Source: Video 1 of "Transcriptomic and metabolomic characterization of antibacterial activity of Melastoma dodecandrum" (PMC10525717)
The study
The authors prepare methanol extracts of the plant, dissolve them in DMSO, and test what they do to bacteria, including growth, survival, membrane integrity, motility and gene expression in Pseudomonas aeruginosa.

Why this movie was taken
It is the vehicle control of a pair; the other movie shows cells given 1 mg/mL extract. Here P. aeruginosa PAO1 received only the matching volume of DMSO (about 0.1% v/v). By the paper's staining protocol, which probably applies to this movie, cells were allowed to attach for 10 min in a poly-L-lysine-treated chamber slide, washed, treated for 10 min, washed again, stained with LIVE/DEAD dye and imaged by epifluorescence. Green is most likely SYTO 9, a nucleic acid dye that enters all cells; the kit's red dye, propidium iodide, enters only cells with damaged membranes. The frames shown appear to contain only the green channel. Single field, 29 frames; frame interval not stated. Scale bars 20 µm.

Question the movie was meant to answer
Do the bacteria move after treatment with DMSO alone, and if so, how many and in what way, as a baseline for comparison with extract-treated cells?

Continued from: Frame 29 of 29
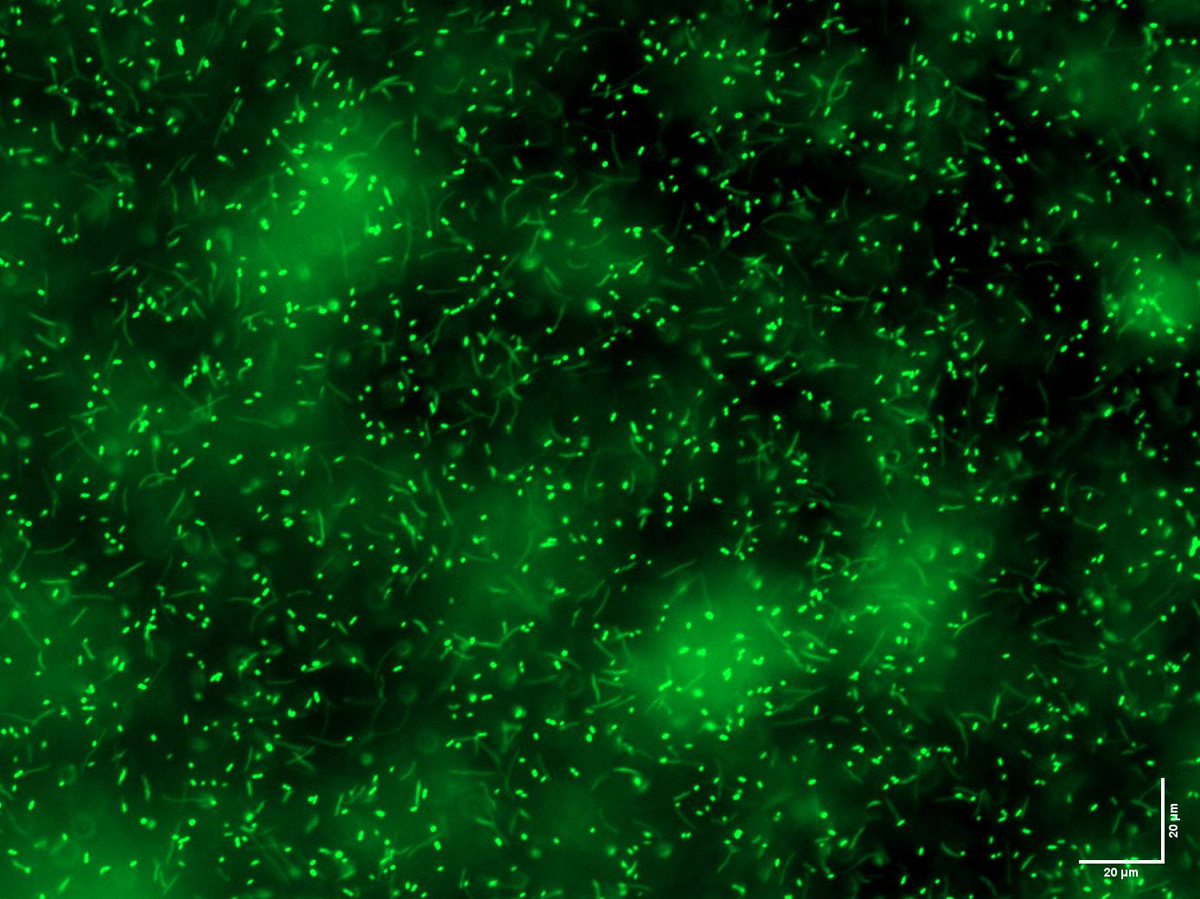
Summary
Each P. aeruginosa cell swims by turning a polar flagellum, powered by protons flowing across the inner membrane (PMC11633141), so sustained swimming reports a working motor and an energised membrane. In this DMSO control, the population is split from frame 1 to frame 29. Many cells swim, drawing faint, curved paths that are replaced by a new set in each frame; many paths reach about 10 µm within one exposure and point in unrelated directions. Other cells, including a short column near the centre, stay fixed, probably held by poly-L-lysine. The fixed group is almost unchanged: about 860 bright spots stay in place throughout. The number of in-focus paths also holds, but swimming drifts mildly: typical paths shorten from about 8 to just under 7 µm, and bright compact rods that come and go double. Bleaching can hide faint path ends but cannot add compact rods, so some slowing or more pausing is likely.

Diffuse clouds, probably loose out-of-focus groups of cells, move over the attached layer. The lower-central one travels mainly to the right throughout, while the right-hand one moves down by frame 9, back up by frame 17, then right by frame 29. Uneven, changing flow probably carries them. The frame interval is not stated, so these events can be placed only by frame number.

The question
Largely answered. Yes, the bacteria move after DMSO alone: comparing frames 1, 5 and 9 shows new paths among fixed rods, and frames 17 to 29 show that swimming persists. The manner is mostly smooth, curved, self-propelled swimming in all directions. Reversals are possible but unproven, since crossing paths can look the same.

Roughly 220 to 330 paths longer than 4 µm are in focus per frame, depending on how paths touching fixed rods are counted. In the extract movie the same count gives about 1 to 10 among some 2,400 fixed spots, so the difference far exceeds the drift within this control. A true motile fraction stays uncertain, because compact rods include slow or turning swimmers and cells leave focus. Speeds, and any mild slowing by DMSO itself, need the exposure time, the frame interval and untreated cells.

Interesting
First, many swimmers follow arcs. Drag near glass is known to curve P. aeruginosa paths, and because the flagellum reverses, both clockwise and counterclockwise arcs are predicted (PMC5155295). I am moderately confident that the curvature is real, but not of its cause. Tracking cells at high speed at several heights would show whether curvature is confined to the surface and whether its sense switches at reversals.

Second, the clouds persist while deforming and drifting at different rates, and sharp swimming paths are about 30% denser beneath or within them than elsewhere. They could be loose clumps, or swimmers gathering around oxygen or nutrients. I favour passive transport of groups that include swimmers, with low to moderate confidence. Confocal stacks, tracer beads and a non-flagellated mutant would separate flow, clumping and active gathering.

Third, attached rods remain still beside vigorous swimmers under the same treatment. They could differ in surface adhesion, motor state, cyclic-di-GMP level or viability. The split is clear; its cause is a guess. Propidium iodide, uncoated glass, a cyclic-di-GMP reporter and a pilus mutant would test these options.

